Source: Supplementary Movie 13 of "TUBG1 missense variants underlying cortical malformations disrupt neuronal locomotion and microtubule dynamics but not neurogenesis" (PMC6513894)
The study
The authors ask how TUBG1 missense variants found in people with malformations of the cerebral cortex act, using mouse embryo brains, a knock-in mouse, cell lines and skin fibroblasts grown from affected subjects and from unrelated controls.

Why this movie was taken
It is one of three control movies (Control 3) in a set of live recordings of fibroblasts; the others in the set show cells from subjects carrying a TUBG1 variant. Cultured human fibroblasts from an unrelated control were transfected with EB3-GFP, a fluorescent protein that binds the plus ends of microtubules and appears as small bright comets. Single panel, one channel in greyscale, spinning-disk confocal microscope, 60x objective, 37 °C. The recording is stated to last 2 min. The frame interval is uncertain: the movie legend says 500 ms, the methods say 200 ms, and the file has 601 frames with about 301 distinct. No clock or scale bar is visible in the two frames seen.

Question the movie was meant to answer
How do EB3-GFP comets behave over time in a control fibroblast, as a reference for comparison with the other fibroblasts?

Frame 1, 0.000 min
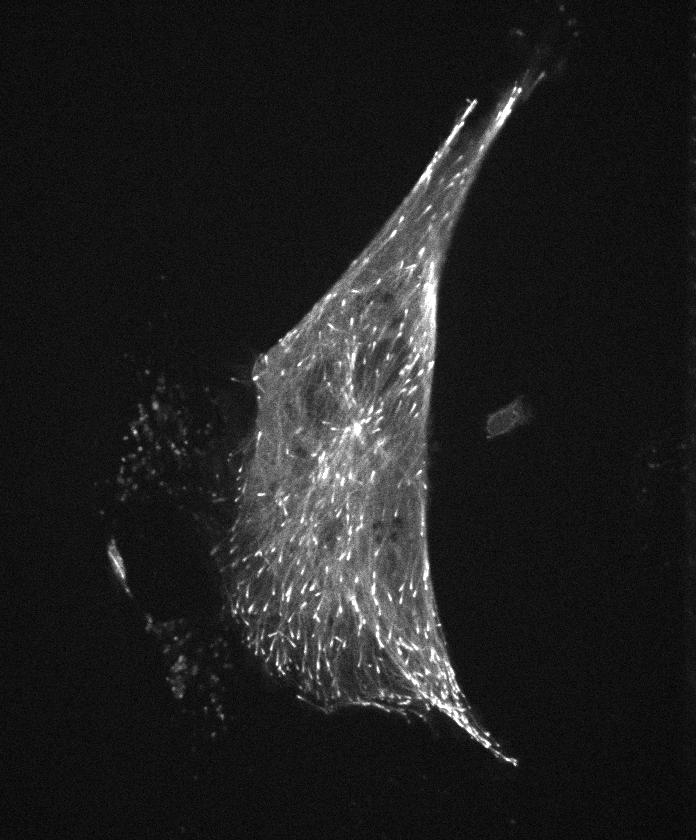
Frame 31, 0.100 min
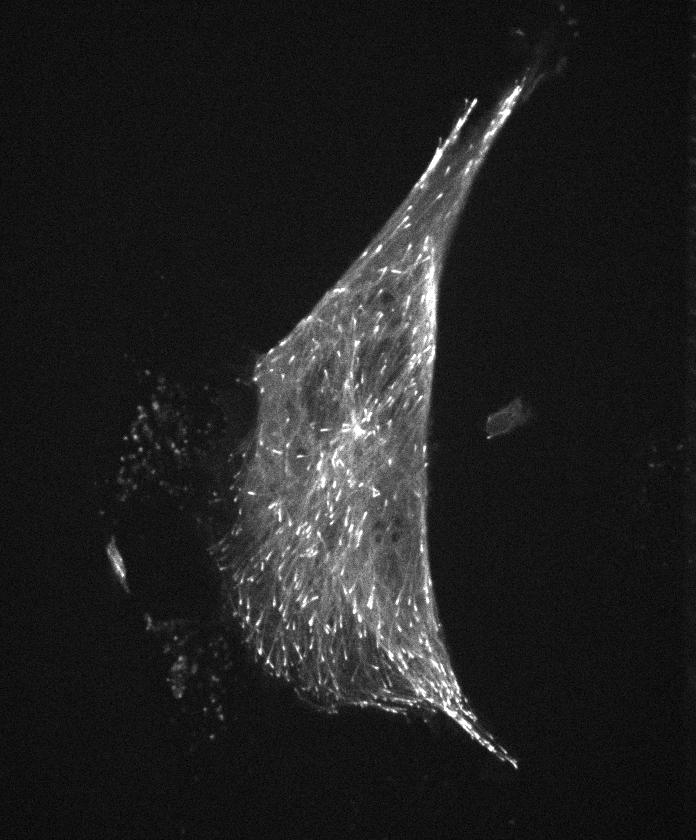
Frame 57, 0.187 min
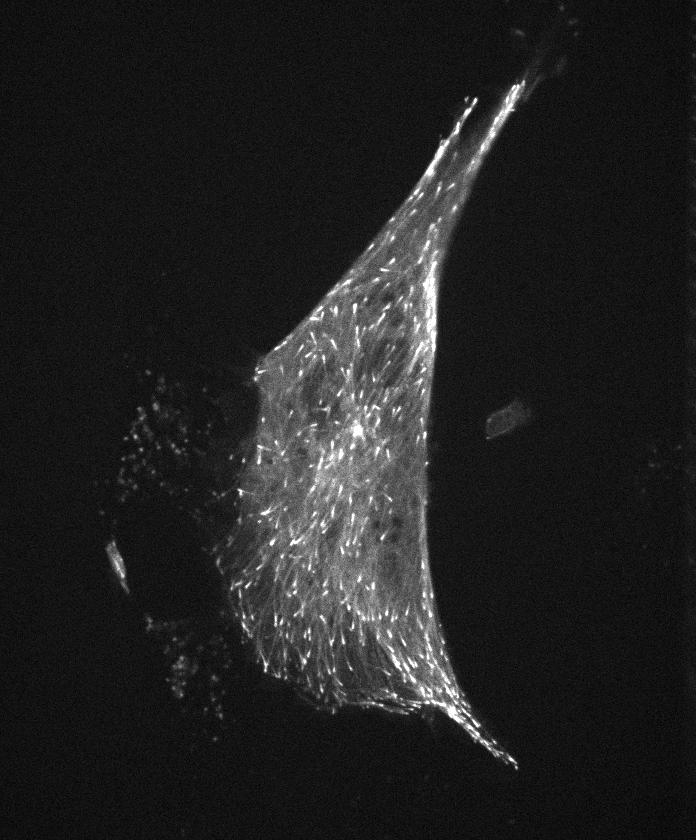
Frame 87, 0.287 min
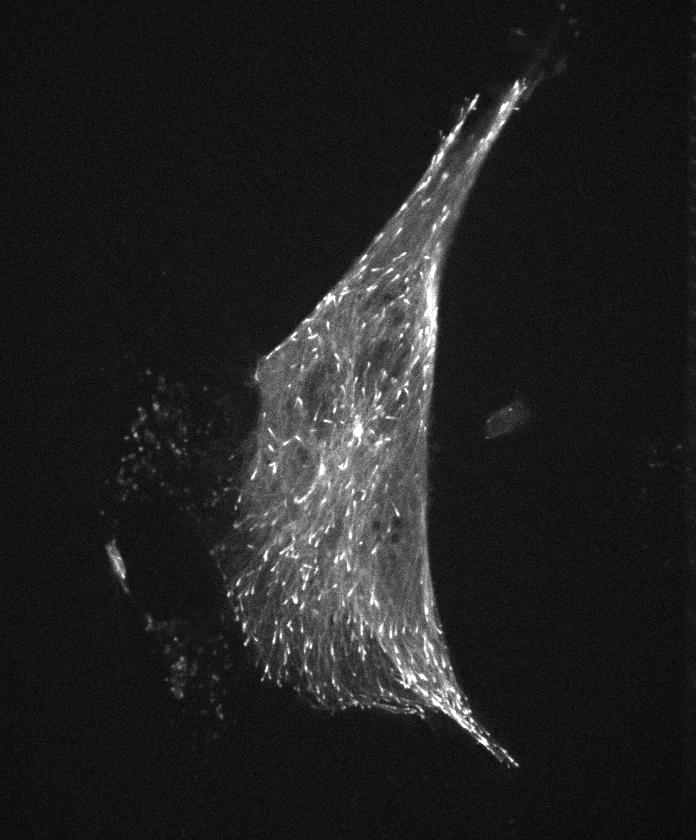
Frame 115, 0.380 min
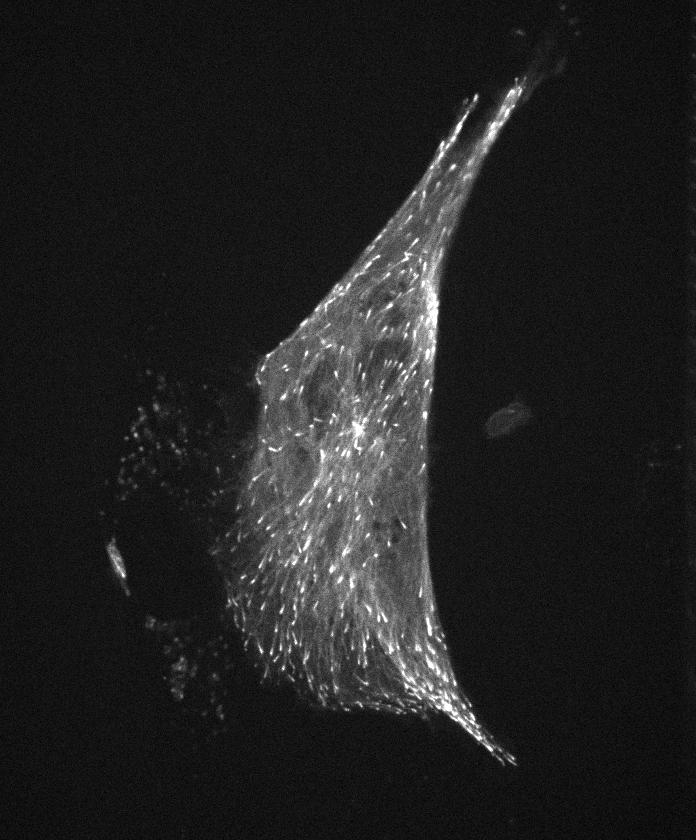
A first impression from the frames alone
Microtubule growth slows by about 15% while the number of growing ends stays steady. The earlier notes report a gradual drop in typical comet speed with comet number constant to within a few percent, and the other two controls also slow. Established knowledge: growth speed and the balance of starts and stops can be regulated separately, and EB comet length depends on growth speed and cap maturation time. Inference: the cell may lose free tubulin or growth-factor activity, or respond to light or cooling, while compensating in starts or episode lifetime. A control that is not at steady state affects any comparison with variant cells.

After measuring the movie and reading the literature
Microtubule growth slows while it is being filmed
In this control skin cell the tips of growing microtubules slow by about 14% during the recording while new growth starts at the same rate, and all four other fibroblast recordings examined slow too (20–28%); imaging light is the leading suspected cause, since it is already known to slow microtubule growth, but it was not tested here.

What causes the slowing could not be tested: there is no low-light recording, temperature log or unexposed cell. What can be said is that it is real.

In this control fibroblast, growing ends tracked separately in the first and last 50 kept frames fall from a median of 0.859 to 0.742 px per frame, about 14%. The drop is present in 30 of 32 matched regions and in all three brightness classes. It holds when ends are compared at the same age after track start (ratio 0.856), and a correlation method that detects no comets agrees (0.842). Early frames dimmed to the late level keep their speed.

The claim of steady number is narrower. Counts hold at 513 to 506 only when the threshold follows the bleaching; a stricter one loses 8%, and fixed ones 14–23%. Growth starts and track life in this cell barely change, so no compensation is seen.

Slowing appears in 5 of 5 fibroblast movies and 7 of 7 trackable cells. Steady starts do not: they hold in three of three controls and fall in both variant movies. The HeLa control gave too few tracks to judge.

A change shared by controls and variants suggests that recording causes it. Light is the leading candidate because 488 nm light alone slowed EB1-labelled ends by 11% in HeLa cells at 37 °C (PMC4611486). Two measurements speak against a simple dose account: the most bleached cell slows least, and the dimmer cell of the Thr331Pro pair slows more than the brighter. Cooling fits these as well. A camera-clock fault is unlikely, but comet tails shorten clearly in only two movies, less surely in two, and not measurably in the main one. I put light at 55% and cooling or disturbance at 28%.

The source paper plots mean velocities from manual kymographs and, in the passages and figures I examined, no change over time. The drift within one recording (14–28%) is comparable to the published difference between Control 3 and variants (about 0.51 against 0.41 µm/s), so it matters which part of a recording is measured. Variants overlap controls early and are lowest late, but Tyr92Cys slows no more than two controls; with one movie per line this is a lead, and it does not show that the published comparison is wrong.

Slowing under light is already known. What remains is its course inside an ordinary recording, and a caution.

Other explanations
1. Cooling or disturbance after focusing: about 28%. For: common to all movies and independent of brightness, fitting the poor match with bleaching. Against: Methods state 37 °C and 5% CO2; each recording would need to cool from its own start (inference). Not excluded, no temperature log.
2. Tracking bias from bleaching, saturation or region: about 2%. Against: dimmed-frame, region-, brightness- and age-matched tests and correlation.
3. Frame-interval drift: about 5%. A clock fault should not shorten comets. Tails shorten clearly in 2 movies (3.32 to 2.92, 3.36 to 2.85 px); in 2 the fall has overlapping intervals (4.10 to 3.59, 4.16 to 3.62); in the main movie it is absent within error (3.34 to 3.27), although width falls 5.5 to 4.5 px. Dimmed controls unchanged. So not firmly excluded for the main movie.
4. Older or more peripheral ends in the late window: about 3%. For: ends slow within their own tracks (second/first half 0.907, steeper than the 0.985 expected from the drift). Against: age-matched ratios are 0.856, 0.842, 0.792, 0.822, 0.731, with no interval reaching 1; region-matched drop persists.
5. Cell-specific change unrelated to recording, such as falling free tubulin or growth-factor activity: about 7%. Against: 7 of 7 cells slow. For: size differs between cells and growth starts fall in the two variant movies.

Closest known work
Nearest: PMC4611486 (opened), Wäldchen et al. 2015. Same: EB-labelled growing ends in human cells at 37 °C slow under light, 11% with 488 nm alone. Differs: HeLa, EB1-YFP, before and after deliberate irradiation; no count of growth starts in the passages read. Left as new: only the course inside an ordinary EB3-GFP recording of fibroblasts, with growth starts steady in the three controls; and light is not proven here.
PMC8606533 (opened): comet length follows growth speed; cells with significant bleaching discarded. No progressive slowing in the passages read.
PMC6513894 (source paper, opened): mean velocities only.
PMC10620154 (not opened; abstract opening): light prolongs mitosis; different readout.

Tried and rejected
Bleaching bias: early frames dimmed, no change. Fixed late threshold: 0.745 against 0.742. Region and brightness mix. Detector bias. Frozen frames. Movies 11 and 13 being one cell: no. Timing fault by comet tail: undecided in the main movie. Age mix: age-matched drop persists. Brighter or more bleached cells slowing more: not found, counts against a simple light-dose account. HeLa comparison: too few tracks. Literature searches found no closer report than PMC4611486.

